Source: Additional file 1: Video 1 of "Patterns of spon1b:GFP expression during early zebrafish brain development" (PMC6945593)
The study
The authors use light sheet microscopy of live transgenic Tg(spon1b:GFP) zebrafish embryos, 22 to 96 h post fertilization (hpf), to describe which brain cells express GFP from the spon1b (F-spondin) promoter and how these cells behave over time.

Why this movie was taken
To follow single cells in two subnuclei of the habenula, dorsal (dHb) and ventral (vHb; the paper places it caudal and ventral to the dHb). No treatment. Grey is GFP. Each frame is a maximum projection of 250 µm depth, cropped and aligned, gamma 0.75. Dorsal view, anterior left, one panel. Spheres (6 µm models) mark manually tracked cells; their colour gives displacement squared (cyan 0 to magenta 947.887, unit not printed). Lines are tracks coloured by time (violet early, red late), drawn in full from the first frame. Subnuclei are not labelled. 12 frames, about 2.5 h apart; clock 0 to 27:30 h, zero being 48 hpf. Scale bar 20 µm.

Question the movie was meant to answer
Do individual cells of the two habenular subnuclei change position between 48 and 75.5 hpf, and if so how far and in what direction?

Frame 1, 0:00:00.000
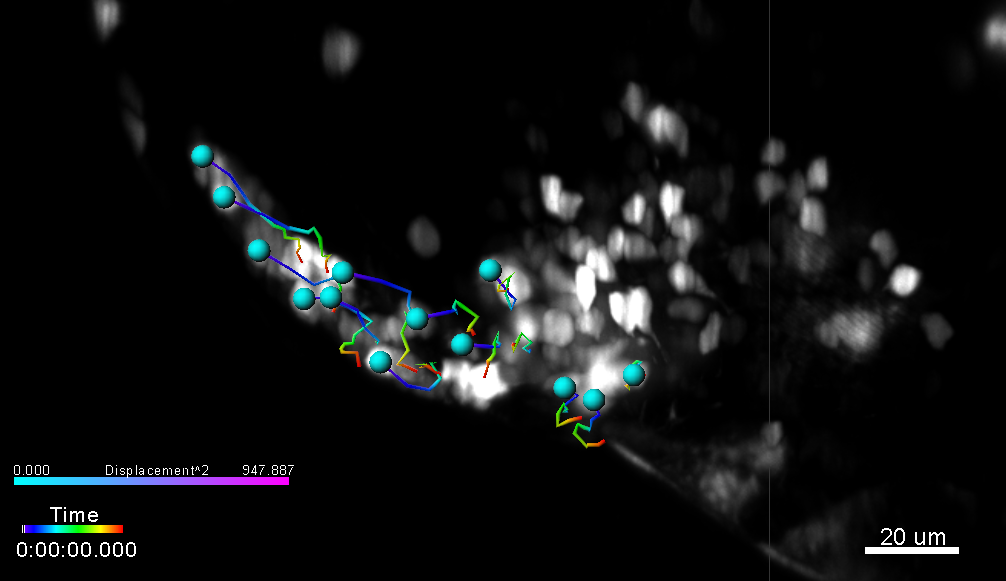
The habenulae are paired nuclei of the dorsal forebrain whose neurons, in the mature circuit, carry forebrain signals to midbrain and hindbrain targets. Their dorsal (dHb) and ventral (vHb) subnuclei have different connections. In other zebrafish work, vHb cells arise caudal and lateral to the dHb, about 40 µm from it at 48 hpf, and later come to lie beside it (PMC3827927). Here GFP reports spon1b promoter activity; F-spondin itself is a secreted matrix protein implicated in axon guidance, and GFP shows neither where it goes nor what it does. The experiment asks whether cells in each subnucleus hold their places or move as the brain grows.

At 48 hpf, GFP-expressing cells already form a narrow curved band that runs caudally into a denser group, and neighbouring cells differ strongly in brightness. Thirteen marked cells sit at zero displacement: seven lie along the band, probably dHb, and three form a caudal cluster, probably vHb. Three more lie just behind the band and could belong to either. The tracks, drawn ahead of time, show that the rostral cells will shift by up to about 31 µm, at first mainly caudally and later more sideways, while the caudal three stay more local. Parallel neighbouring paths would fit tissue remodelling carrying cells along, as well as active migration; tracks alone cannot separate these.

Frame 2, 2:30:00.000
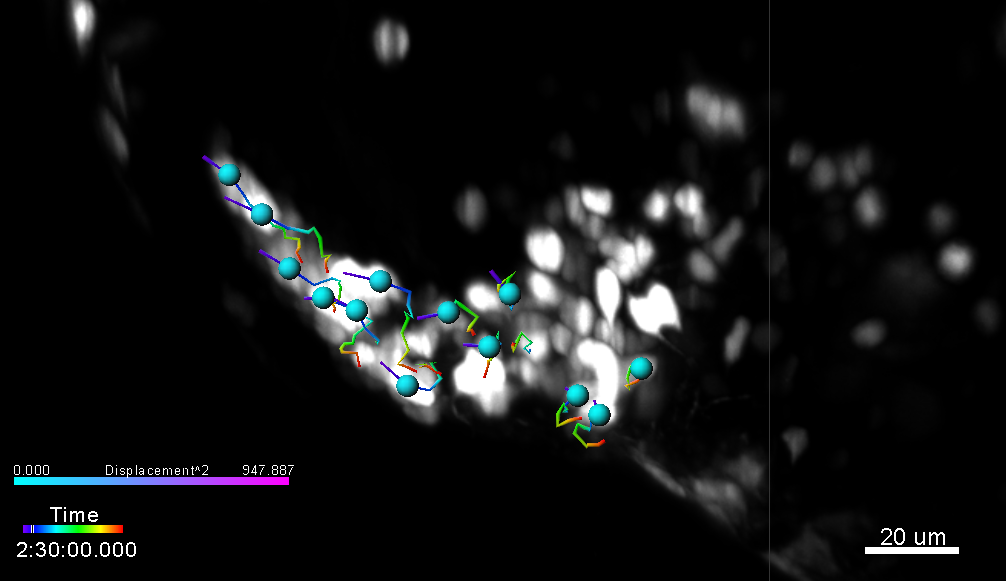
The habenula's tracked cells all change position in these first 2.5 h, but much of the movement is shared with the tissue around them. The seven probable dHb cells in the band move about 4-9 µm and the three just behind it about 6-7 µm, mainly caudally and largely in parallel. The caudal three, probably vHb, move only about 2-3.5 µm in differing directions. The spheres barely change colour because these steps are small beside the largest displacement, about 31 µm if the scale is in µm².

The band cells keep roughly their order, and the labelled band shifts with them, which favours bulk tissue movement over cells crawling independently. Untracked neurons near the caudal group also shift about 5 µm caudally, and isolated GFP cells well away from the band about 10 µm. Brain growth or imperfect alignment of the embryo could therefore account for most of this step.

GFP brightens strongly in the band and caudal group, while some cells further caudal do not brighten. This would fit continuing spon1b promoter activity and build-up of stable GFP in maturing neurons, although changes in depth or imaging could add to it.

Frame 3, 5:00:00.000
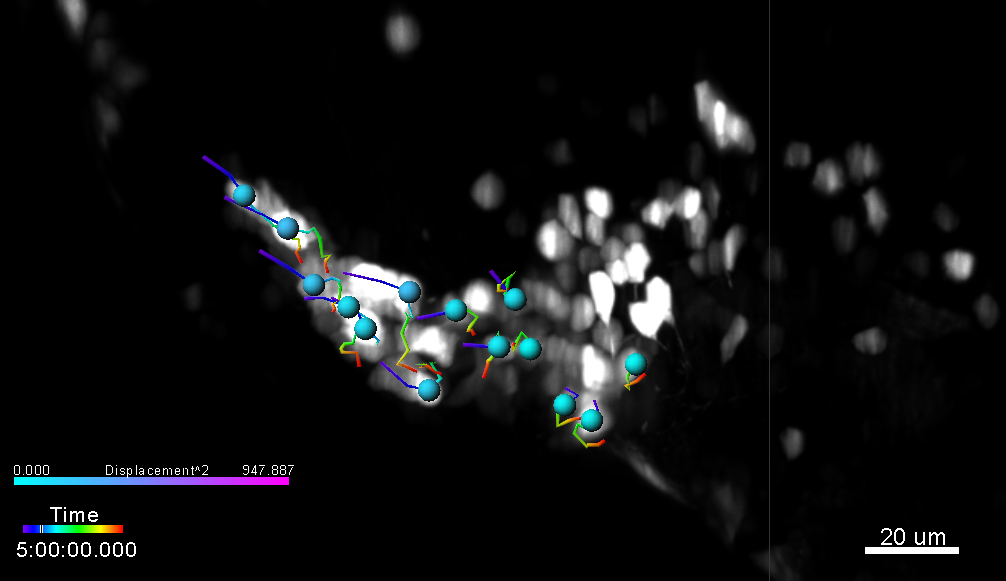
The rostral habenula is closing on a caudal part that barely moves, so the nucleus is probably compacting along its length. The seven rostral, probable dHb cells again shift caudally, about 4-7 µm each in roughly parallel paths, and some are now nearly 15 µm from their starts. The three cells just behind the band slow to 2 µm or less, while the probable vHb cells drift about 1.5-3.5 µm, mostly rostrally. Untracked neurons near the vHb move only about 0.5-1 µm and GFP cells far caudal hardly move, so misalignment of the whole frame is an unlikely cause. This gradient fits local tissue remodelling, though cells migrating together would look similar. A fourteenth marked cell begins its track beside the slow ones.

GFP dims in much of the band, and a very bright cluster beside the slow cells largely fades. GFP is usually too stable for promoter shutdown alone to do this so fast, so depth or imaging changes probably contribute, and the earlier brightening is weak evidence for maturation.

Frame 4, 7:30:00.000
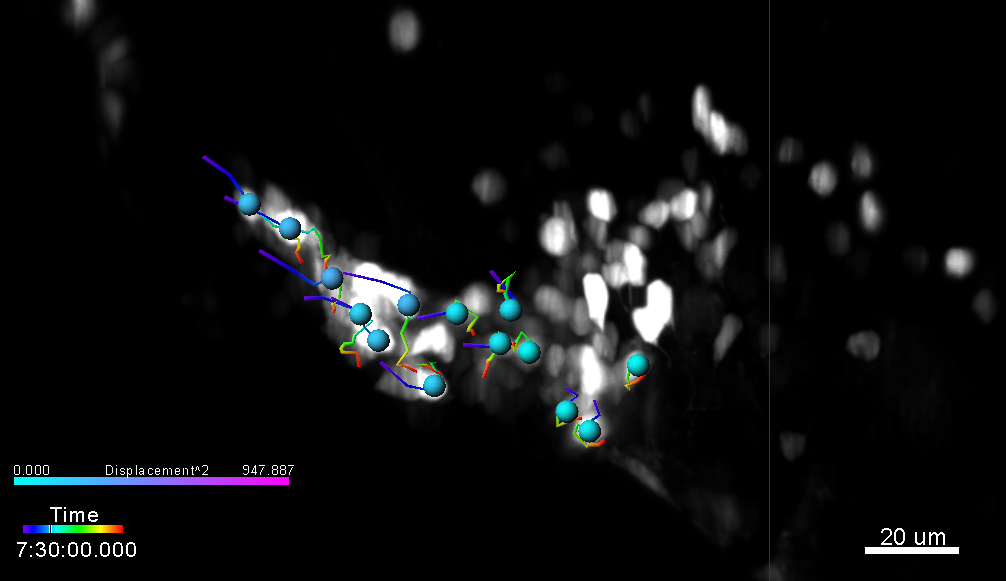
The caudal shift of the probable dHb is losing speed and coherence. At its rostral end, one marked cell moves only about 2 µm and its neighbour almost stops, while three mid-band cells still travel about 3-4 µm, mainly caudally but on diverging lines. The next cell along turns, giving up its caudal course for about 3 µm of sideways movement. The leading displacements are now about 14-17 µm. This mixture suggests local rearrangement within the band on top of bulk tissue movement, although the smallest steps are close to what manual tracking can resolve.

Three of the four slow cells, including the late-tracked one, hold within about 1 µm, while the fourth shifts about 2.5 µm sideways. Two probable vHb cells also move mainly sideways, by about 1.5-2 µm, so their earlier rostral drift was not sustained. Untracked neurons nearby, including very bright ones with thin processes, largely stay put, arguing against whole-frame drift. GFP in the band changes little, giving no clear sign of altered promoter activity.

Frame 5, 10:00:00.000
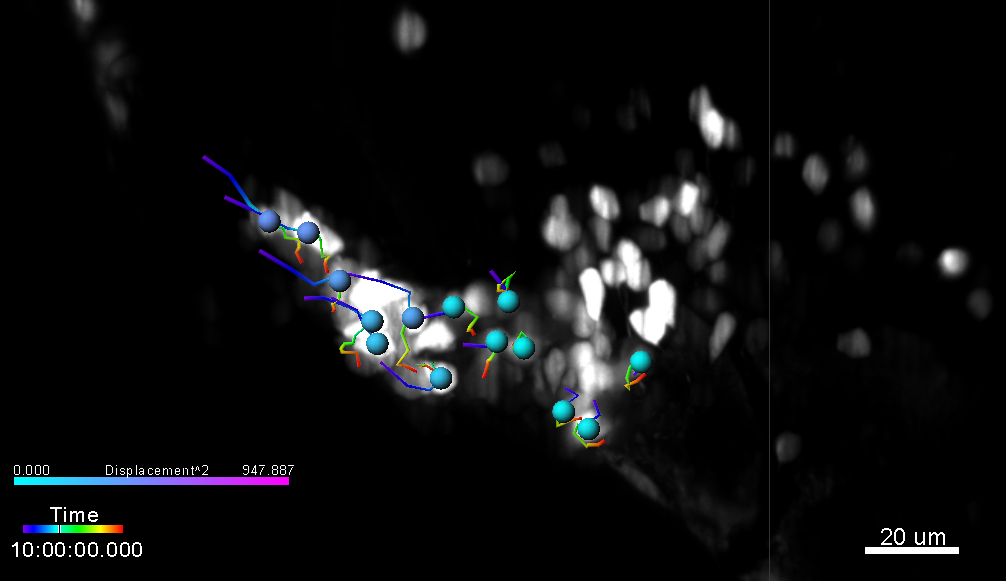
The rostral end of the probable dHb is advancing again, so its earlier near-stop was a pause rather than the end of its caudal shift. Its two marked cells move about 4-5.5 µm, mainly caudally, and now lie nearly 20 µm from their starts. The mid-band cells ahead of them cover only about 1-3 µm, and the cell that had turned continues sideways for another 3 µm. Spacing between several neighbours shrinks, which supports compaction plus local rearrangement within the band.

The slow cells behind the band shift 1-2 µm, some slightly rostrally, while the three probable vHb cells stay within about 1 µm, close to tracking error. Several untracked GFP cells far caudal also shift rostrally by 1-2 µm, opposite to the dHb. Simple whole-frame drift cannot produce this convergence; remodelling of surrounding brain tissue could, as could a slight head tilt that foreshortens the projection. GFP remains strong in the band, with no clear change in promoter activity.

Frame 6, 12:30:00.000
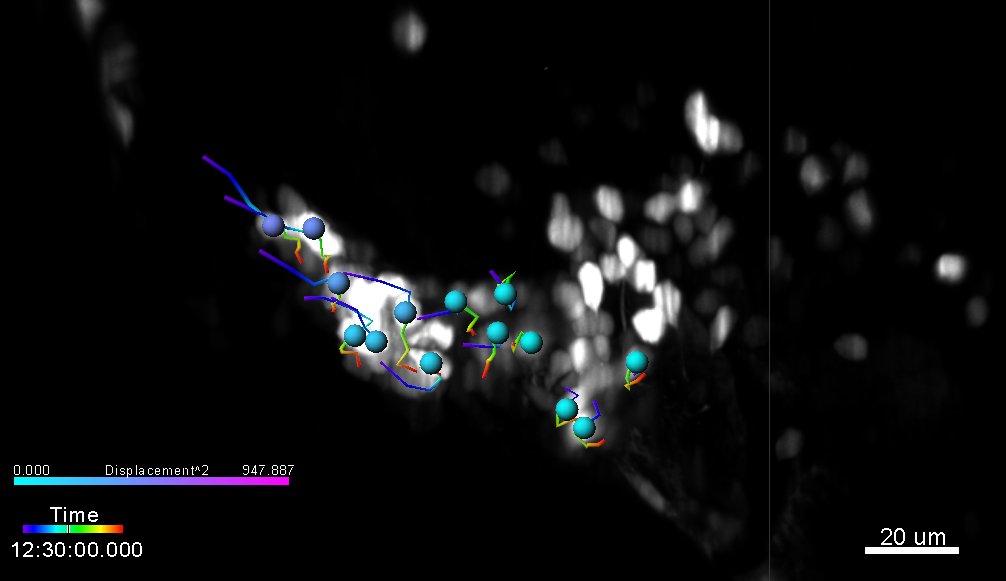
The probable dHb has almost stopped advancing caudally, and its cells now mainly rearrange within the band. The two rostral cells move only about 1-1.5 µm, leaving them roughly 20-21 µm from their starts. Two mid-band cells change course, one shifting nearly 5 µm and the other nearly 4 µm, both rostrally but sideways in opposite directions. The previously turning cell also backs up about 2 µm, while two close neighbours hardly move. Such divergence over a few cell widths argues against bulk transport alone. Neighbours jostling in a crowded nucleus would explain it, as would short active movements; mistracking in this saturated cluster remains possible.

The slow cells shift 1-2 µm, three of them sideways and one caudally, so compaction is not continuing uniformly. The probable vHb cells stay within about 1 µm, effectively in place. GFP stays strong in the band; beside the vHb cells it dims somewhat, which could simply reflect depth or overlap changes rather than altered promoter activity.

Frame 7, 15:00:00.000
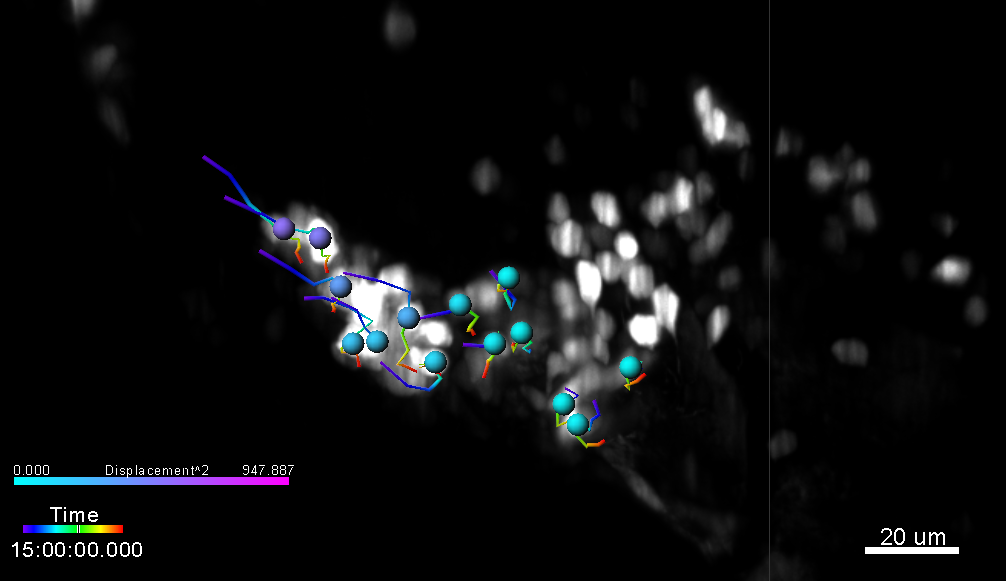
The strongest rearrangement has now moved to the slow cells just behind the probable dHb band. Three of these four neighbours step about 2.5-3.5 µm, two toward one side and the third toward the other, and one thereby comes back closer to where it started. Such opposed steps between adjacent cells suggest local exchange of position rather than migration along a shared route. The rostral pair gains another 2-2.5 µm, partly caudal, reaching about 22-23 µm from its starts, so the near-stop noted last time was again only a slowing. Most mid-band cells move 1.5 µm or less.

The probable vHb cells shift about 1.5-2 µm, all with a rostral component but on diverging lines. Untracked GFP cells nearby shift rostrally too, by only about 0.5 µm, so shared tissue movement or residual misalignment explains part of this. The remainder is close to tracking error and is no sign of vHb migration.

GFP dims in parts of the band and beside the vHb, while many caudal neurons stay bright. Cells changing depth or overlap could cause this, so it does not establish reduced spon1b promoter activity.

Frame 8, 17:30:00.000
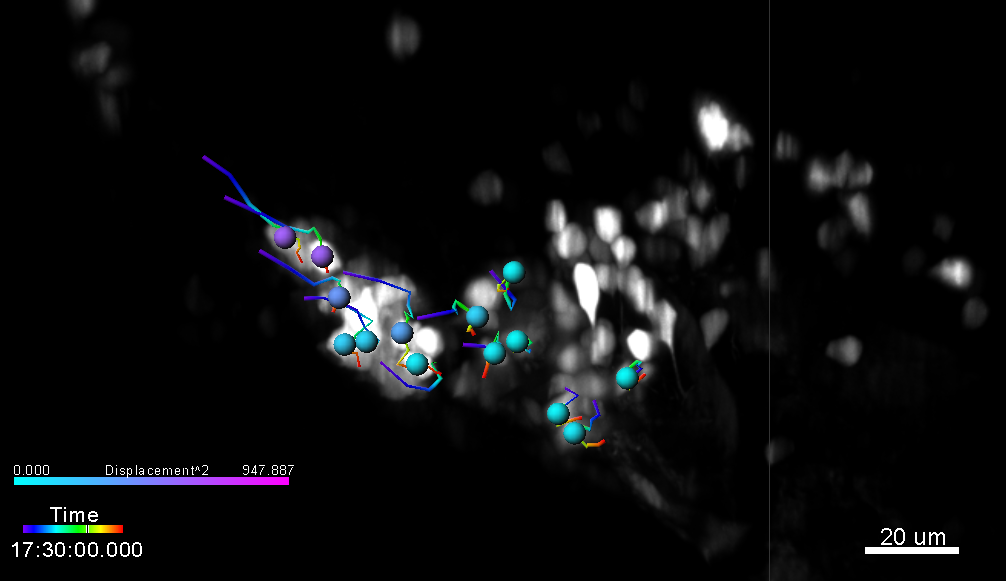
The probable dHb band and the slow cells behind it are now separating, even as the band itself continues to shorten. One slow cell moves about 4.5 µm caudally and sideways, while three mid-band cells shift about 2-4 µm rostrally, opening the gap between these groups by 3-5 µm. The same rostral steps bring the caudal end of the band closer to its rostral end, from about 43 to 39 µm. Such opposed steps fit neighbours rearranging, or the tissue between them expanding, better than one migratory stream.

The rostral pair moves about 2 and 4 µm, almost purely sideways, reaching roughly 24 µm from its starts without gaining caudally. Much of this is probably passive: the three probable vHb cells and many untracked GFP cells shift about 2 µm toward the same side. Far caudal cells barely follow, so regional tissue movement or slight head rotation is likelier than uniform frame drift, and vHb migration is not needed.

Caudal to the habenula, a very bright cell now shows a clearer tapering process, consistent with a neuron, though turning or a depth change could have exposed an existing one.

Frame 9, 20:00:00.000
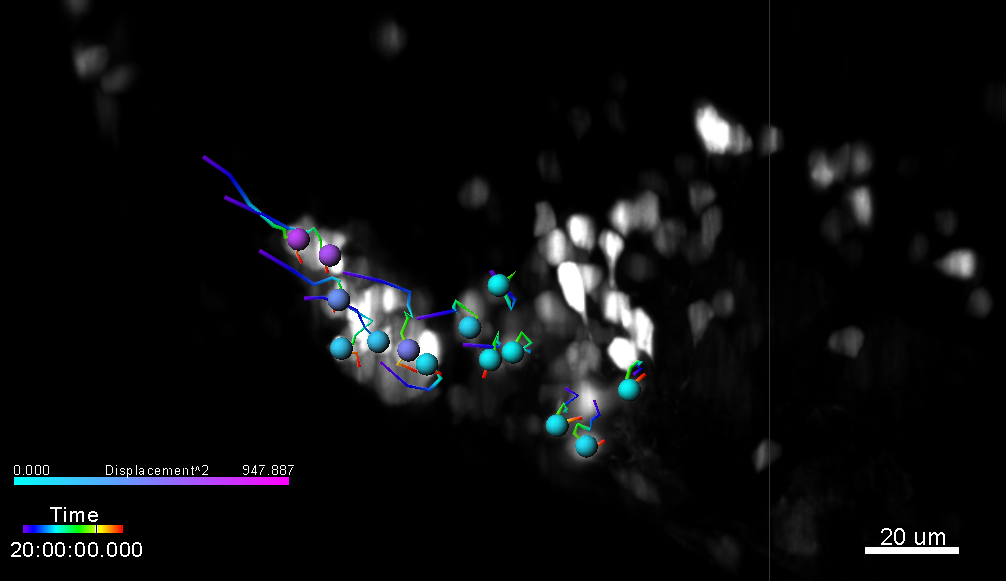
The gap that opened behind the probable dHb band closes again, while the band itself shortens only slightly. The rostral pair advances about 2-3 µm caudally, to roughly 26-27 µm from its starts, and two mid-band cells follow by 2-3 µm. A third mid-band cell makes the band's largest step, nearly 4 µm mainly sideways, ending about 5 µm from a neighbour. The slow cells come the other way: one retraces about 4 µm, and its neighbours shift about 1.5-3 µm sideways or rostrally, narrowing the gap to the band by several micrometres. Such short back-and-forth steps look like local rearrangement rather than travel.

The probable vHb cells move about 2.5-4 µm mainly sideways, one also caudally. Some of this may be passive: untracked GFP cells nearby shift rostrally by about 3 µm and slightly toward the same side, while far caudal ones move nearly 2 µm toward the opposite side, so the tissue is deforming or tilting rather than drifting uniformly. The rostral pair's caudal advance runs against nearby untracked cells, so local remodelling probably contributes there.

GFP dims across much of the band but brightens beside the vHb; changing depth or overlap could explain both. Caudal to the habenula, another bright cell now shows a tapering process, consistent with a neuron.

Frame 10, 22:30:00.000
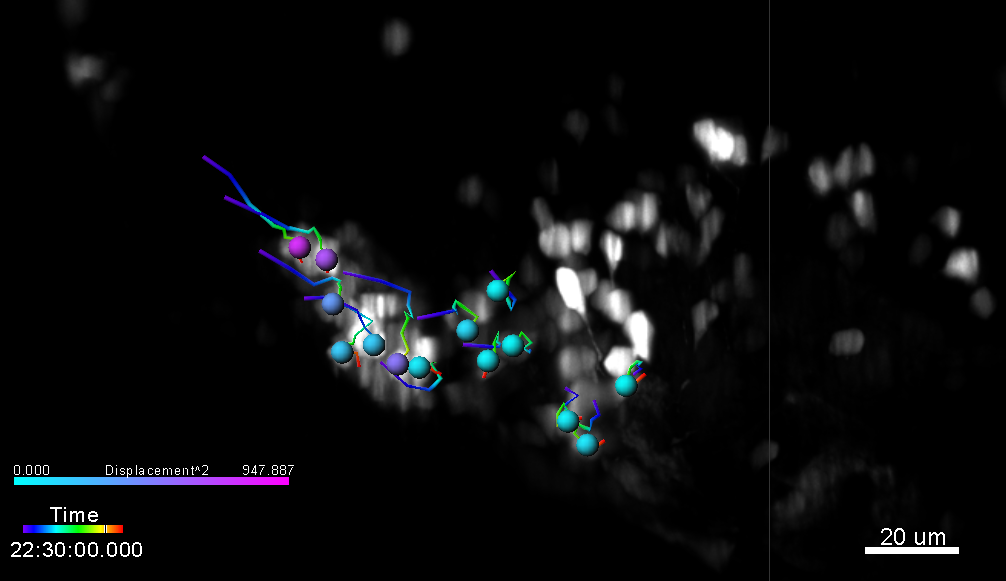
The probable dHb has slowed, and its cells now mostly settle with small shifts, so last note's caudal push has not continued. The rostral pair moves only about 1-2 µm, mainly sideways, leaving it roughly 25-28 µm from its starts. One mid-band cell stands out, stepping nearly 4 µm sideways and rostrally while its neighbours move 1-1.5 µm; local rearrangement fits this, though mistracking in crowded tissue is possible. The slow cells stay within about 1.5 µm.

Among the probable vHb cells, one shifts nearly 3 µm caudally while the others move about 1 µm or less. Shared tissue movement alone does not explain that difference, but one step is weak evidence for active migration.

Between these groups and the caudal neurons, the very bright tapering cell shows a thin process traceable for about 10 µm, further than before. It is probably an axon or other neurite; it may be extending, or simply be clearer because overlapping GFP has dimmed. The wider dimming in the band again does not establish promoter shutdown.

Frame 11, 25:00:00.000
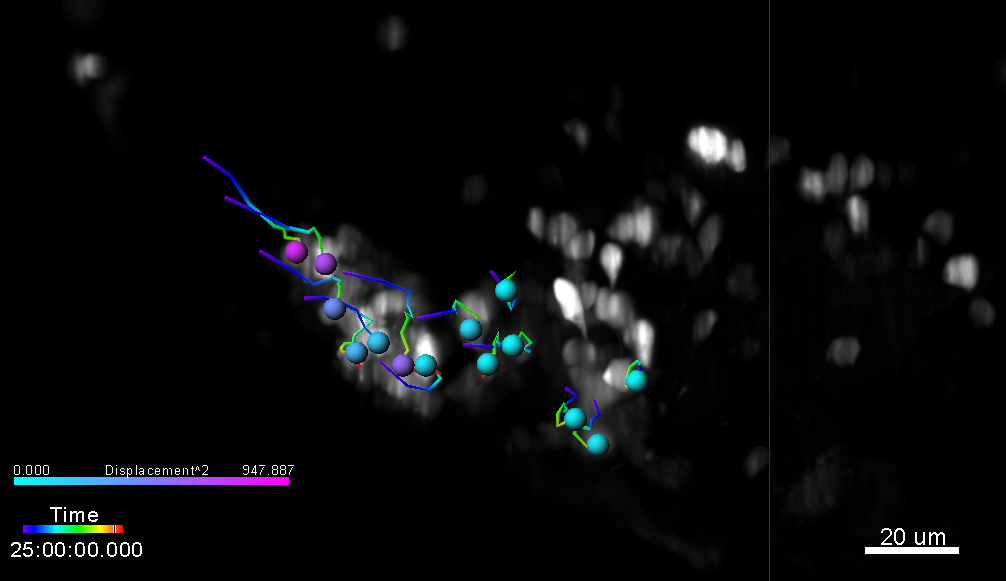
The probable dHb is largely holding its position: the rostral pair drifts only about 1 µm sideways, staying roughly 25-28 µm from its starts. Most other band cells move 1.5 µm or less, near tracking error. The exception is the mid-band cell at the band's outer edge, which moves about 3 µm caudally as its neighbours barely shift, consistent with continued local jostling.

All three probable vHb cells move about 1.5-2.5 µm caudally. That shared direction makes the single-cell difference in the last note weaker evidence for active migration. Nearby untracked GFP cells instead shift about 2-3 µm mainly sideways, so uniform frame drift does not explain it; local tissue deformation or slight head tilt could.

The bright tapering neuron's thin process can now be followed only for a short distance, so its earlier appearance is poor evidence for outgrowth. Retraction is possible, but since this cell and several neighbours dim together, changed depth or imaging probably contributes.

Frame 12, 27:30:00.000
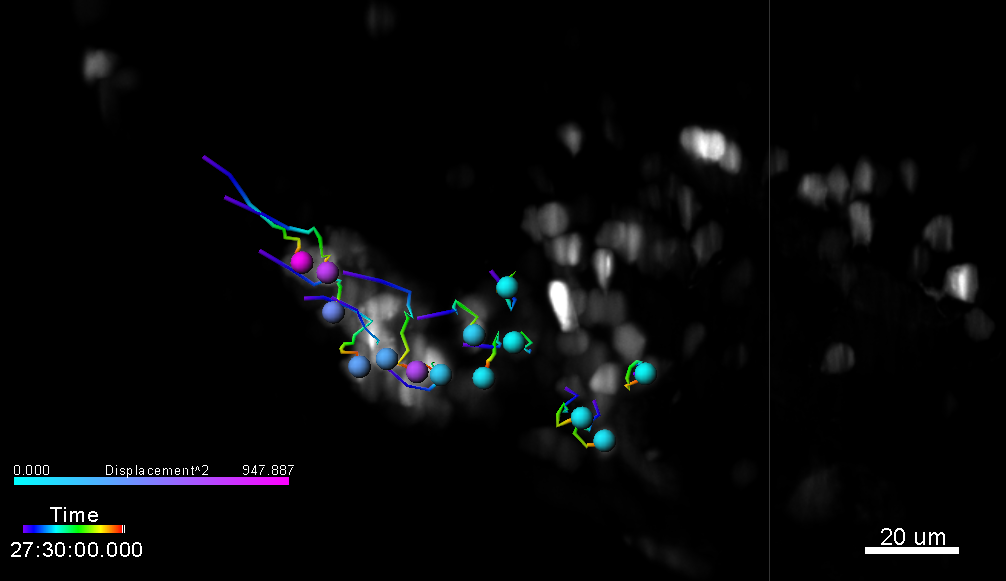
The probable dHb is moving again, so last note's settled state was another pause. Four clustered mid-band cells step about 3-4 µm together, caudally and toward one side; the rostral pair adds 2-2.5 µm, mostly sideways. Part of this is probably passive, since far caudal GFP cells shift about 2 µm toward the same side. Yet another mid-band cell and three of the four slow cells barely move while the fourth steps 3 µm sideways, so local rearrangement persists. The probable vHb cells drift 1.5-2.5 µm caudally, against nearby untracked neurons that move about 2 µm rostrally.

GFP drops abruptly through the habenula, by about a third in the band and by more than half around the vHb, with less loss far caudally. So fast a fall fits changed depth or imaging better than promoter shutdown.

By 75.5 hpf, rostral and mid-band dHb cells lie roughly 13-31 µm from their starts, mostly on a diagonal that is about as much sideways as caudal, and the slow cells about 4-13 µm. The vHb cells end within about 9 µm. The band is therefore displaced and reshaped more, by probable tissue movement plus neighbour exchange; these projected tracks do not demonstrate active migration in either subnucleus.

